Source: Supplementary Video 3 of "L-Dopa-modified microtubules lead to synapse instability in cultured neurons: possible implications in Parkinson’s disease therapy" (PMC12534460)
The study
L-Dopa, the main Parkinson's disease drug, can be added to the end of α-tubulin in place of tyrosine by the enzyme tubulin tyrosine ligase (TTL). The authors treat cultured mouse hippocampal neurons with L-Dopa or vehicle and examine microtubules, dendritic spines and synapses, using neurons without TTL for comparison.

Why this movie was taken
It is the vehicle-treated (no L-Dopa) TTL knockout condition of the live-imaging experiment. It shows a dendritic segment of a neuron at 18 days in vitro. LifeAct-RFP (magenta, upper panel) labels actin, which is enriched in spines; EB3-YFP (green in the upper panel, the same signal alone in gray in the lower panel) binds the plus ends of growing microtubules. White arrows, where they appear, were added by the authors. Spinning-disk confocal, maximum projection of 4 planes 0.7 µm apart, one frame every 5 s for 5 min; printed clock in min:s. Scale bar 5 µm.

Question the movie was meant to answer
In a TTL knockout neuron without L-Dopa, how do the EB3-labelled microtubule ends behave over 5 min, and where do they go relative to the actin-rich spines?

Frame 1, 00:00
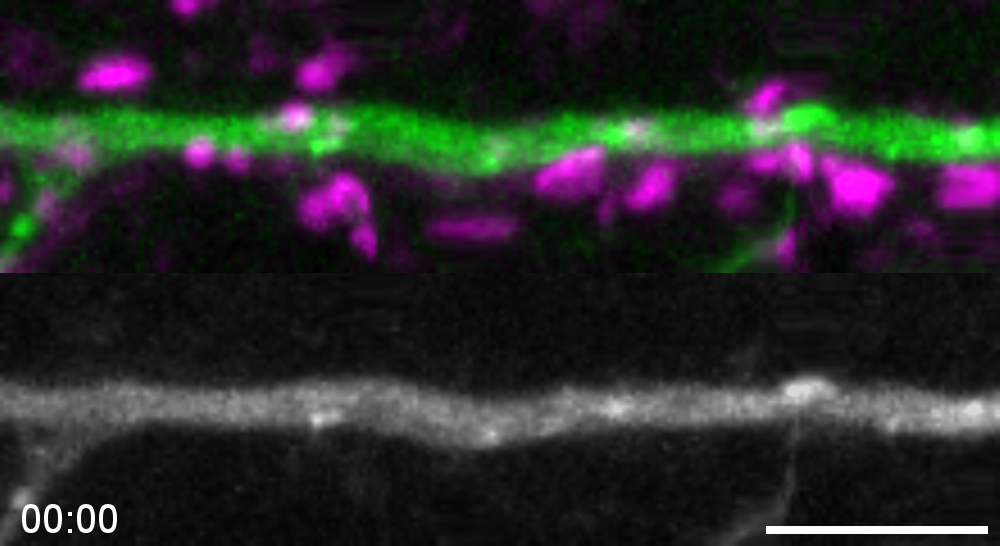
This dendrite carries a bundle of microtubules along its shaft, while its spines, the protrusions that receive most excitatory input, are built mainly on actin. EB3 binds the stabilising cap of a growing plus end and falls off when growth stops, so a moving comet reports polymerisation. In other work, dendritic microtubules of mixed polarity grow in both directions, and a few briefly enter spines, linked to synaptic activity and cargo delivery. TTL normally restores the terminal tyrosine of α-tubulin. Neurons lacking it accumulate detyrosinated and Δ2 tubulin, typical of long-lived microtubules, and cannot use TTL to add L-Dopa. This vehicle condition therefore shows plus-end behaviour without TTL or drug.

At the start, EB3 fills the shaft as a diffuse pool with several brighter spots, which are candidate growing ends until movement confirms them. LifeAct marks actin-rich spine heads of varied size on both sides of the shaft, and none clearly contains an EB3 spot. Where both signals overlap on the shaft, spines probably project above or below it. The large EB3 swelling at the shaft edge is too broad for a typical comet; it may be an EB3-rich patch or part of a crossing neurite, perhaps continuous with the thin EB3-positive process nearby. Growth direction and spine entry cannot yet be judged.

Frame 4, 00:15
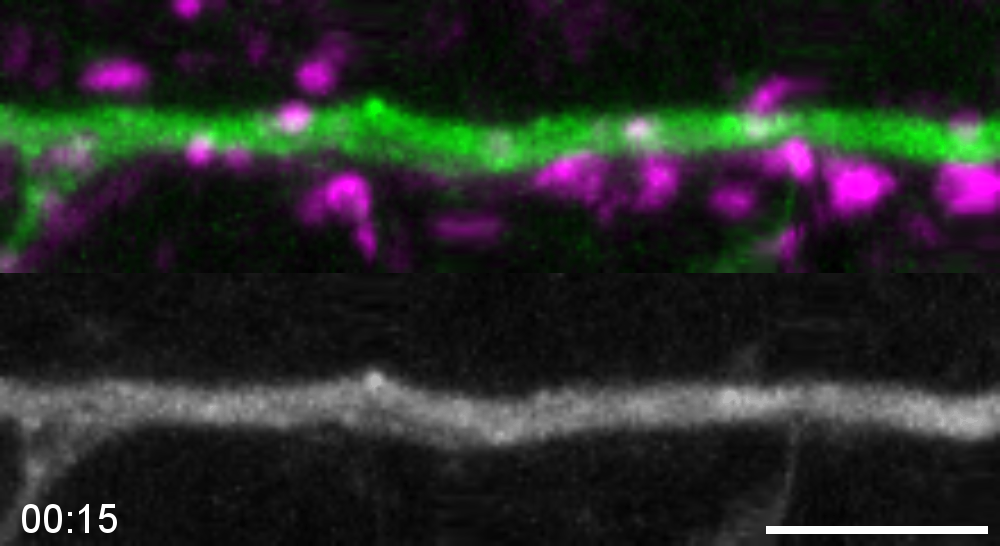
Microtubules in this stretch are actively growing without TTL. The broad EB3 swelling noted earlier behaves like a growing end, or several close together, rather than a fixed patch or crossing neurite. The signal leaves its starting place within 5 s and its likely successors step along the shaft, covering about 1.8 µm in 15 s (about 0.12 µm/s), while the thin EB3-positive process stays put. A second, smaller comet near the opposite edge of the shaft appears to travel the same way at a similar speed, so these two ends probably share polarity; which way the soma lies is unknown.

Other starting spots fade or cannot be matched between frames, consistent with growth stopping, when EB3 is lost, though a comet leaving focus would look similar. By 00:15 a new spot bulges from the shaft edge, without a clear LifeAct-rich head beside it. The spines keep their positions with only subtle changes in shape, and no comet clearly enters one; those passing near them stay in the shaft.

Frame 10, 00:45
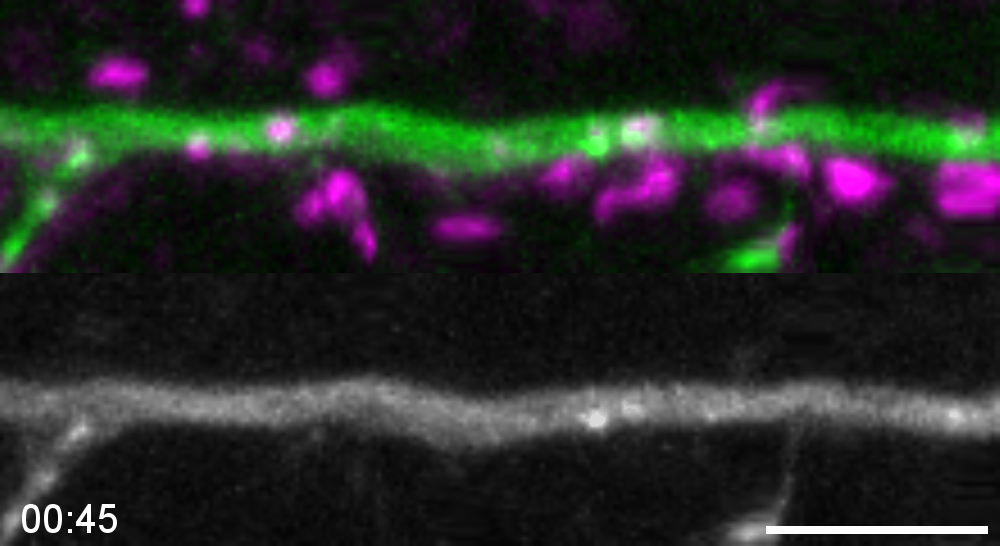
Microtubule polarity in this stretch is probably mixed. Most comets advance toward the end of the shaft where the EB3-positive side process joins: one near the middle of the segment covers about 2.2 µm between 00:20 and 00:40 (0.11 µm/s), and one farther back keeps a similar pace. Along the opposite edge of the shaft, at least one end probably grows the other way, covering about 2 µm between 00:25 and 00:45 (0.10 µm/s). The edge bulge from 00:15 shifts toward the side process and fades by 00:35, so it was probably a comet skirting the membrane rather than entering a protrusion.

At 00:40 the comets dim together, but at least three can still be found on their paths and the away-running one is bright again at 00:45, so a brief focus change explains this better than arrested growth. Two spots also appear in the side process by 00:45.

Comets pass spine bases without turning in. One spot overlaps a LifeAct patch on the shaft, where projection cannot establish entry. Meanwhile actin remodels independently of any visible invasion: a small LifeAct finger strengthens beside one spine head and appears joined to it by 00:45.

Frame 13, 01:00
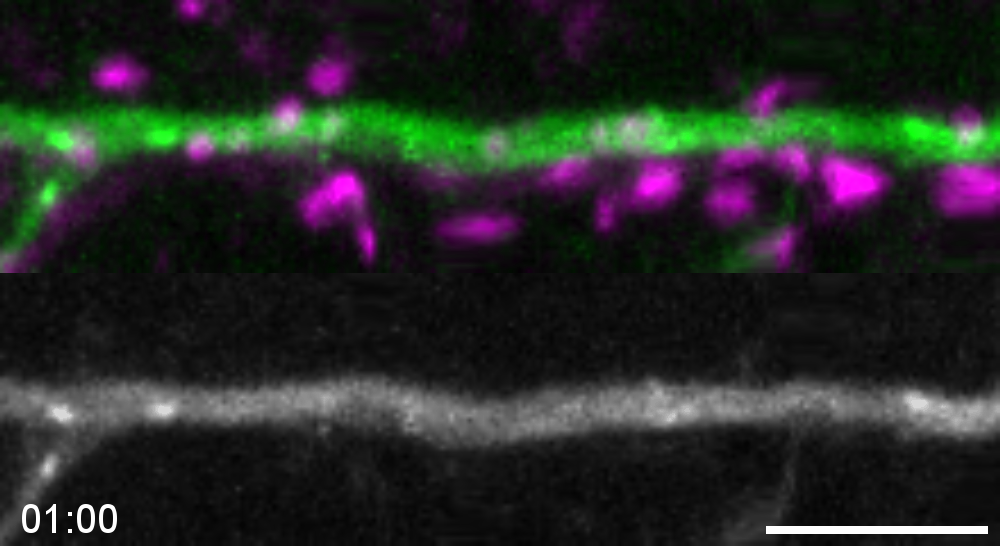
Plus ends keep growing in both directions. The bright mid-shaft comet at 00:45 runs on away from the side process, passes a shaft LifeAct patch and covers about 2 µm by 01:00 (0.13 µm/s), so its overlap with that patch was a tip going by. Near the far end of the segment, a bright comet appears at 00:50 and advances about 0.7 µm toward the side process by 00:55, with a fainter one ahead; by 01:00 they form one elongated signal. At the branch junction, a spot in the side process at 00:45 is followed by spots in the shaft at 00:50 and 00:55 and a bright comet slightly farther along at 01:00. One end may therefore be growing out of the process into the shaft, though other spots there allow different pairings.

A compact EB3 spot appears just outside the shaft at 00:55, in the gap before a hooked LifeAct-rich spine head nearer the side process, and is still there, slightly nearer the shaft, at 01:00. It could be a microtubule end entering the base of that spine's neck, but no path from the shaft is seen and it does not reach the head.

Actin keeps remodelling at another spine: below the shaft LifeAct patch, the LifeAct bridge between a head and its finger weakens by 00:50, leaving them separate by 01:00.

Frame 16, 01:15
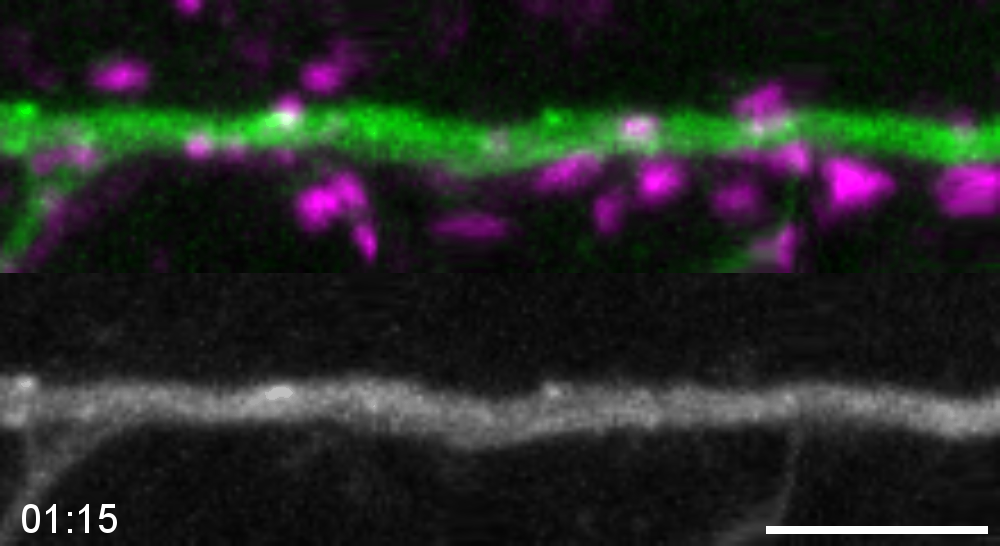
Microtubules continue to grow both ways along this dendrite. The bright comet near the branch junction at 01:00 runs away from the side-process end, covering about 2.6 µm in 15 s (about 0.17 µm/s), faster than the tips tracked before, so its growth is sustained. A second comet climbs the side process at about 0.13 µm/s, reaches the branch junction by 01:10, then becomes too faint to follow. Plus ends therefore also grow out of that process toward the shaft, probably linking the two arrays. Beyond the hooked spine, a slower tip creeps toward the side process (about 0.06 µm/s), and a small edge spot at mid-shaft may be growing the same way, but its track is short.

By 01:15 the long-running comet stretches beneath a LifeAct-rich spot on the shaft edge; the projection cannot separate passing under a spine from entering one. A bright EB3 spot at another LifeAct patch moves about 0.6 µm away from the side process by 01:10 and then dims without visibly invading a spine. The EB3 spot at the hooked spine's neck is gone by 01:05. Near the junction, LifeAct strengthens into a short bridge between neighbouring patches, consistent with local actin remodelling.

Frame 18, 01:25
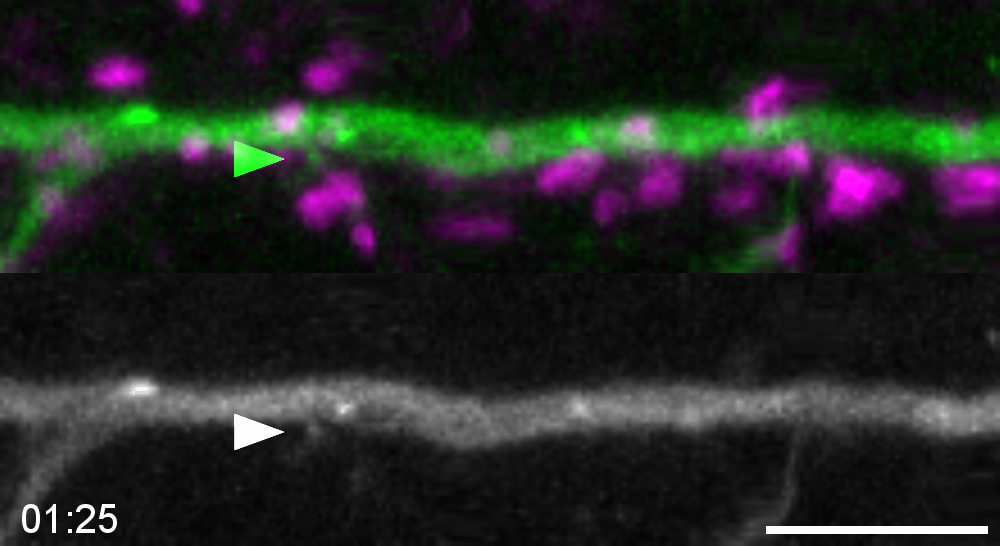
A microtubule may now be growing out of the shaft into a spine neck. At 01:25 a faint EB3 signal emerges from the shaft where the authors' arrowhead points, between the shaft and the hooked LifeAct-rich head, near where a spot lay at 00:55. This fits a plus end entering the neck, but it is dim, seen in one frame and not yet in the head. Its source is uncertain. The slow shaft tip is beside the base at 01:20, yet a similar spot remains there at 01:25. The long-running comet, last seen at 01:20 about 1 µm away across the shaft and heading toward this point, is another candidate.

Elsewhere growth continues within the shaft. Near the branch junction, a bright comet, perhaps the end that climbed out of the side process, follows the shaft edge and covers about 0.6 µm in the last 5 s. Beyond mid-shaft, another end grows in that same direction along the opposite edge at about 0.1 µm/s. The hooked head's own finger, which had a variable LifeAct bridge before this, looks detached at 01:25, so actin is also changing there, without showing which affects which.

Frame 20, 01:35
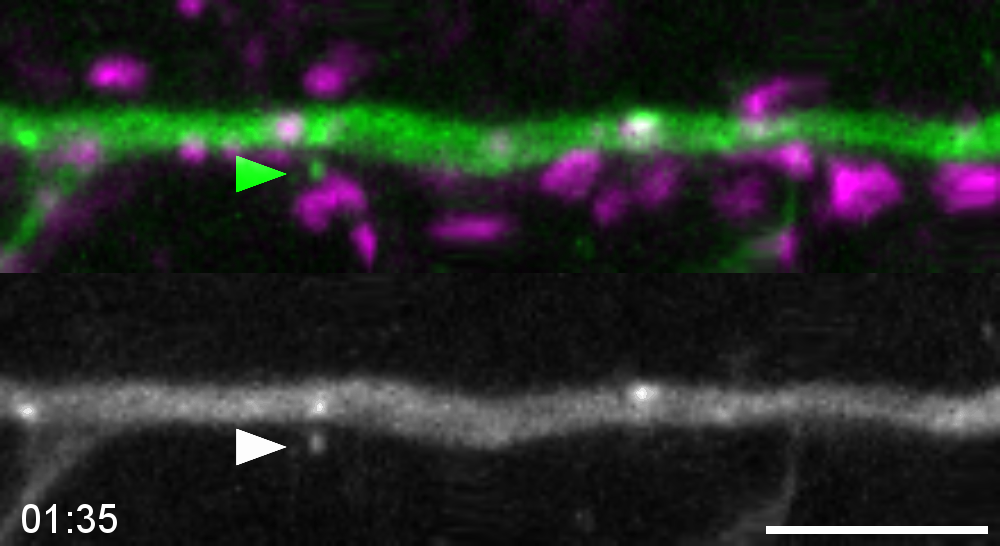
A microtubule end has now probably grown into the neck of a spine, which strengthens the candidate from 01:25. The dim EB3 signal, barely visible at 01:30, becomes a compact spot by 01:35, separated from the shaft and touching the near side of the LifeAct-rich head. It has advanced only about 0.3 µm in 10 s (about 0.03 µm/s), far slower than shaft comets, perhaps because the neck is tight or the actin resists growth, though part of the path may be out of plane. It has not clearly entered the head.

A separate tip in the shaft moves toward the side-process end, then almost stops at the spine's base. It is therefore not the invading end, but could be a second microtubule pausing there. Farther along, another comet probably travels the same way and brightens at a LifeAct patch on the shaft, where projection again hides whether it enters a spine. The comet near the junction is lost, consistent with growth stopping.

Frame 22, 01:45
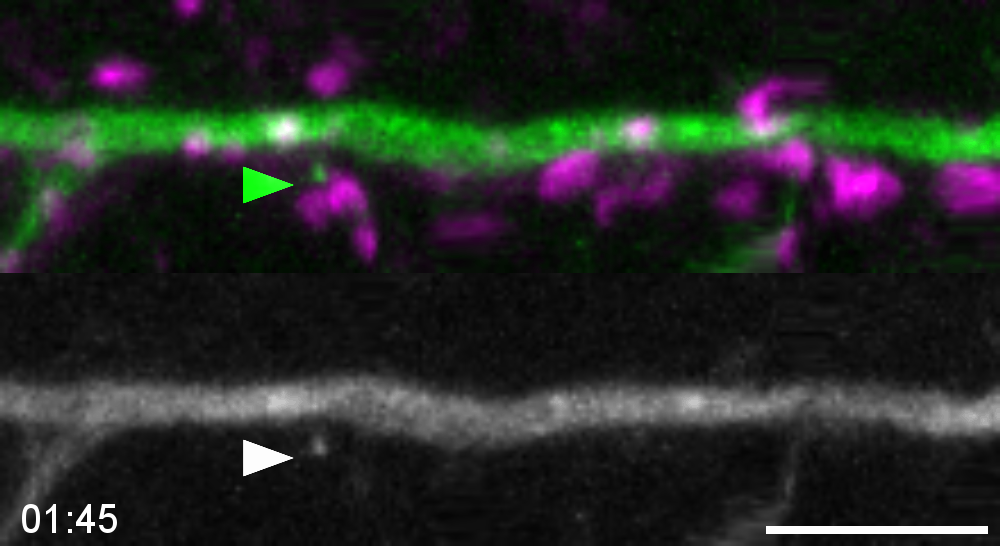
The microtubule in the spine neck holds its position but does not press on into the head. At 01:40 its EB3 signal stretches into a short streak reaching back toward the shaft, as expected if a microtubule runs from shaft to neck, and its tip meets the edge of the LifeAct-rich head. At 01:45 a compact spot remains at the same depth. Growth has probably stalled, perhaps against dense actin. The head's lobe beside the spot looks stronger and its finger nearly rejoins, but similar remodelling preceded the entry.

The shaft tip that paused at this spine's base moves on toward the side process, covering about 0.5 µm in each of the next two 5 s steps, and blurs as it passes a LifeAct patch. Farther along, the bright EB3 signal splits at 01:40 and one part runs the opposite way at about 0.13 µm/s, so it was probably two overlapping ends. That LifeAct patch retains no bright EB3 spot, arguing against sustained spine entry there.

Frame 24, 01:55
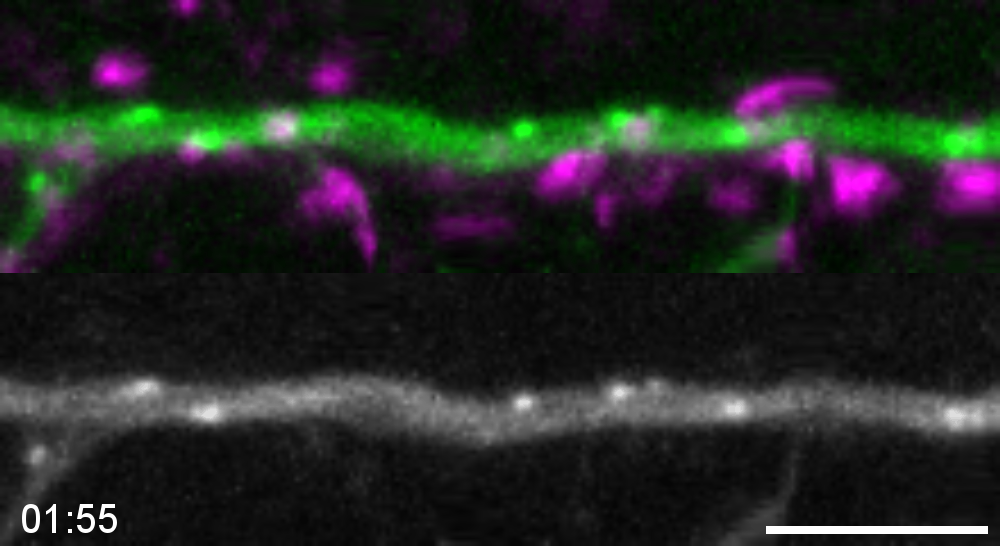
The microtubule end in the spine neck has stopped growing, or at least lost its EB3 cap. The spot dims by 01:50 and is gone by 01:55, ending a visit of about 25 s without visible entry into the head. A catastrophe followed by withdrawal into the shaft is likely, but EB3 marks only growing ends, so a paused microtubule could remain, and the end could have left focus. The spine's finger is continuous with its head by 01:55, so actin remodelling outlasts the visit.

In the shaft, growth picks up. A bright spot at 01:55 may be the tip that passed this spine's base, now quickening toward the side process, but a second spot nearby at 01:50 leaves that link uncertain. A bright comet, first seen at the branch junction at 01:50, advances about 0.9 µm away from the side process. Farther along, the away-running comet continues at roughly 0.1 µm/s near LifeAct-rich spines while its neighbours probably grow oppositely. None clearly enters a spine. Across the shaft from those spines, a LifeAct-rich protrusion has extended an outer arm with no EB3 spot in it, suggesting local actin assembly.

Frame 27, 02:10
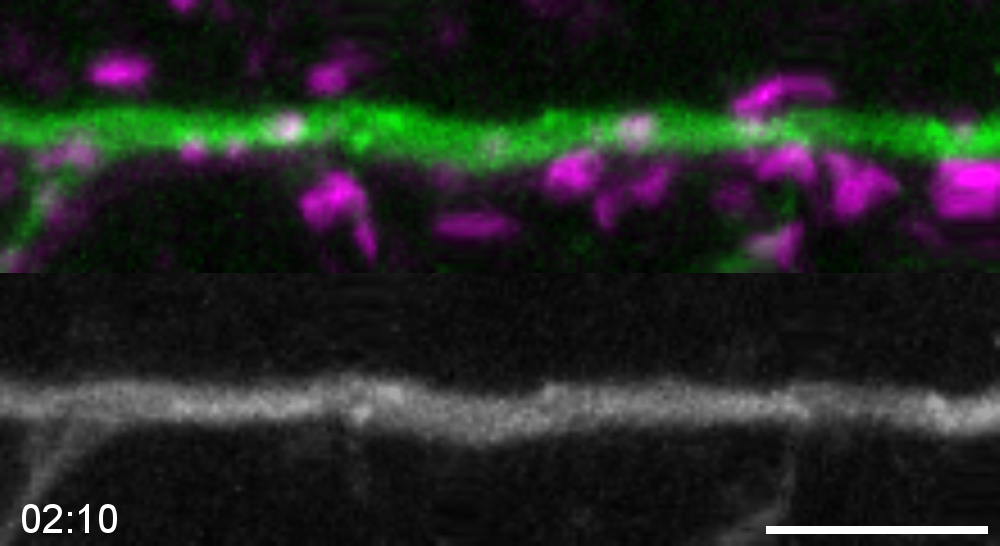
Growing ends dim in this interval, but several keep their course, so growth has not simply stopped. The comet that left the branch junction is still advancing at 02:00, fainter, by about 0.6 µm. The away-running comet farther along is found again in every frame and covers about 1.6 µm by 02:10 (0.1 µm/s). Other bright spots from 01:55 are lost, through pausing, catastrophe or a small focus shift, which would also dim the rest.

One end keeps growing along the shaft edge toward the side process. It covers about 0.8 µm by 02:00 (0.16 µm/s), then slows and dims through 02:10, as expected when the EB3-binding cap shrinks.

At 02:10 a new EB3 spot appears at the shaft edge beside the spine visited earlier, with very faint EB3 signal below it on the finger side. It lies about 1 µm from the neck used in that visit, so a tip passing along the shaft is more likely than a new entry, though one frame cannot decide. The LifeAct-rich head persists and its finger keeps changing shape, so the spine outlasts the visit.

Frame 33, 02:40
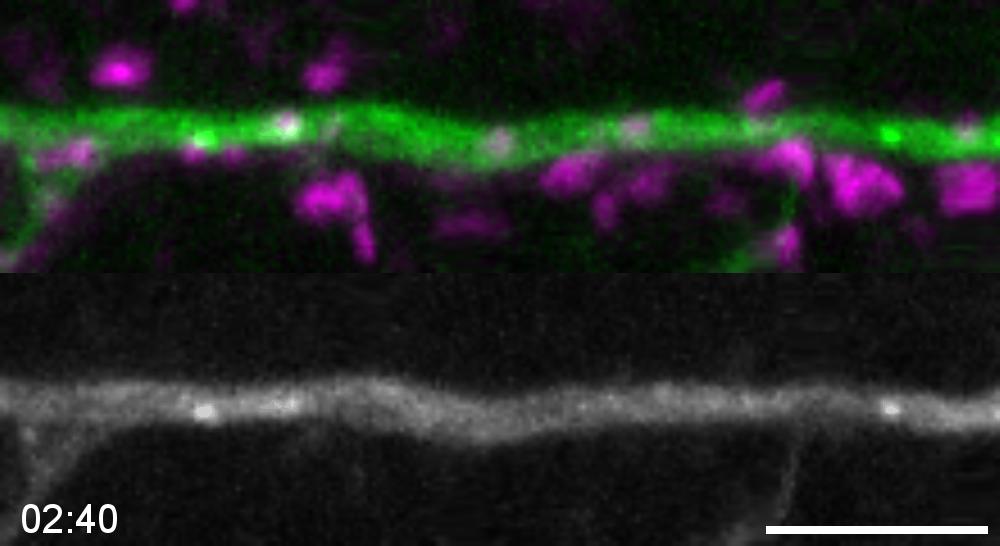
Shaft microtubules keep growing, and the spot beside the visited spine at 02:10 was probably a passing tip: by 02:15 it is gone and an EB3 spot lies in the shaft about 0.4 µm nearer the side process. A tiny EB3 spot at the near edge of that spine's head at 02:20 lasts one frame and has no path leading to it. The neck's faint standing EB3 signal brightens slightly at 02:30 and 02:35, too little to call a growing end.

At the shaft end away from the side process, a bright EB3 signal is probably one growing end. From 02:25 to 02:40 it moves about 1.5 µm toward the side process (about 0.1 µm/s), sharpening and quickening in the last 5 s as it leaves a cluster of LifeAct-rich spines. Near the branch, another end runs the opposite way, moving about 0.6 µm between 02:35 and 02:40 (0.11 µm/s) to lie beside a LifeAct patch.

Actin turns over without visible EB3 arrival. One elongated LifeAct-rich protrusion loses its outer arm, shortening from about 2.2 to 0.9 µm by 02:40. This suggests retraction or filament loss, though bleaching or defocus may contribute. A small LifeAct spot near the neighbouring spines strengthens around 02:25, then fades.

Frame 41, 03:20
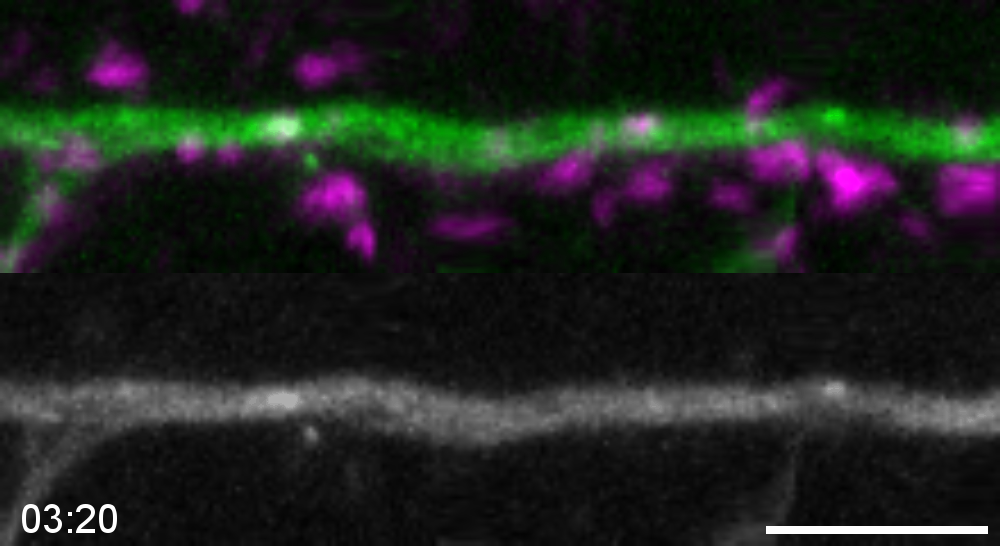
A microtubule end may again be in the neck of the spine visited earlier. At 03:10 a compact EB3 spot lies between the shaft and its LifeAct-rich head, clearly separated from the shaft. It is gone at 03:15, and at 03:20 an equally compact, bright spot sits close to the same place. These could be one end moving in and out of focus, one that stopped and regrew, or two ends. No path from the shaft is seen, and neither spot reaches the head.

The end running away from the side process covers about 3 µm from 02:40 to 03:00 (0.15 µm/s). It passes this spine's base, stalls just beyond it through 03:10 and is lost, so a growing tip can meet a spine without visibly turning in. A second comet starts along a similar route by 02:55 and probably supplies the broad shaft signal now near the spine.

At the other end, the tip leaving the spine cluster continues toward the side process at roughly 0.07 µm/s, with a faster one following. Another hugs the shaft edge beside a large spine, then dims without entering. The visited spine's finger looks less joined to its head again, so its actin keeps remodelling.

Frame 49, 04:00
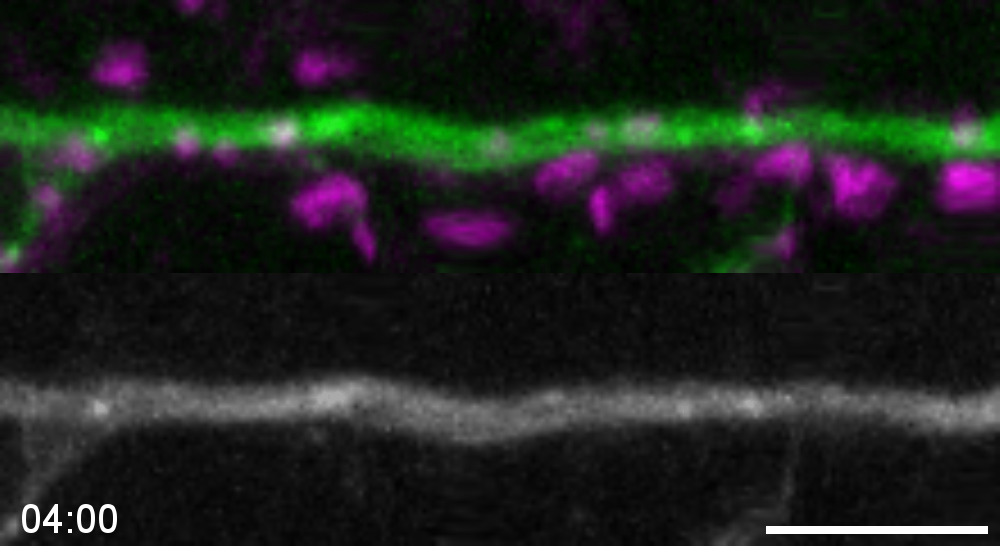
A microtubule end has probably been in the neck of the visited spine again, but only intermittently. After 03:20 the EB3 spot turns dim and diffuse at 03:25, slightly closer to the LifeAct-rich head, and falls to the neck's usual faint level at 03:30. It returns weakly at 03:35 and more brightly at 03:45, then is back at that level from 03:50. A plus end stalling and regrowing would fit, as would several ends or focus changes. No EB3 signal clearly reaches the head. The finger is better joined to the head from 03:35, but earlier cycles without entry argue against assigning a cause.

In the shaft, ends of both polarities keep growing. The second away-running comet passes this spine's base by 03:30. Another end grows the same way, covering about 1.2 µm from 03:45 to 04:00 (0.08 µm/s); it starts over a LifeAct patch and moves past, so overlap there was not spine entry. Others grow toward the side process, one covering about 1.2 µm from 03:25 to 03:40, and another passing the visited spine's base between 03:50 and 04:00 at about 0.1 µm/s without turning in. A small LifeAct-rich protrusion elsewhere strengthens sharply by 04:00 without visible EB3, suggesting local actin assembly or movement into focus.

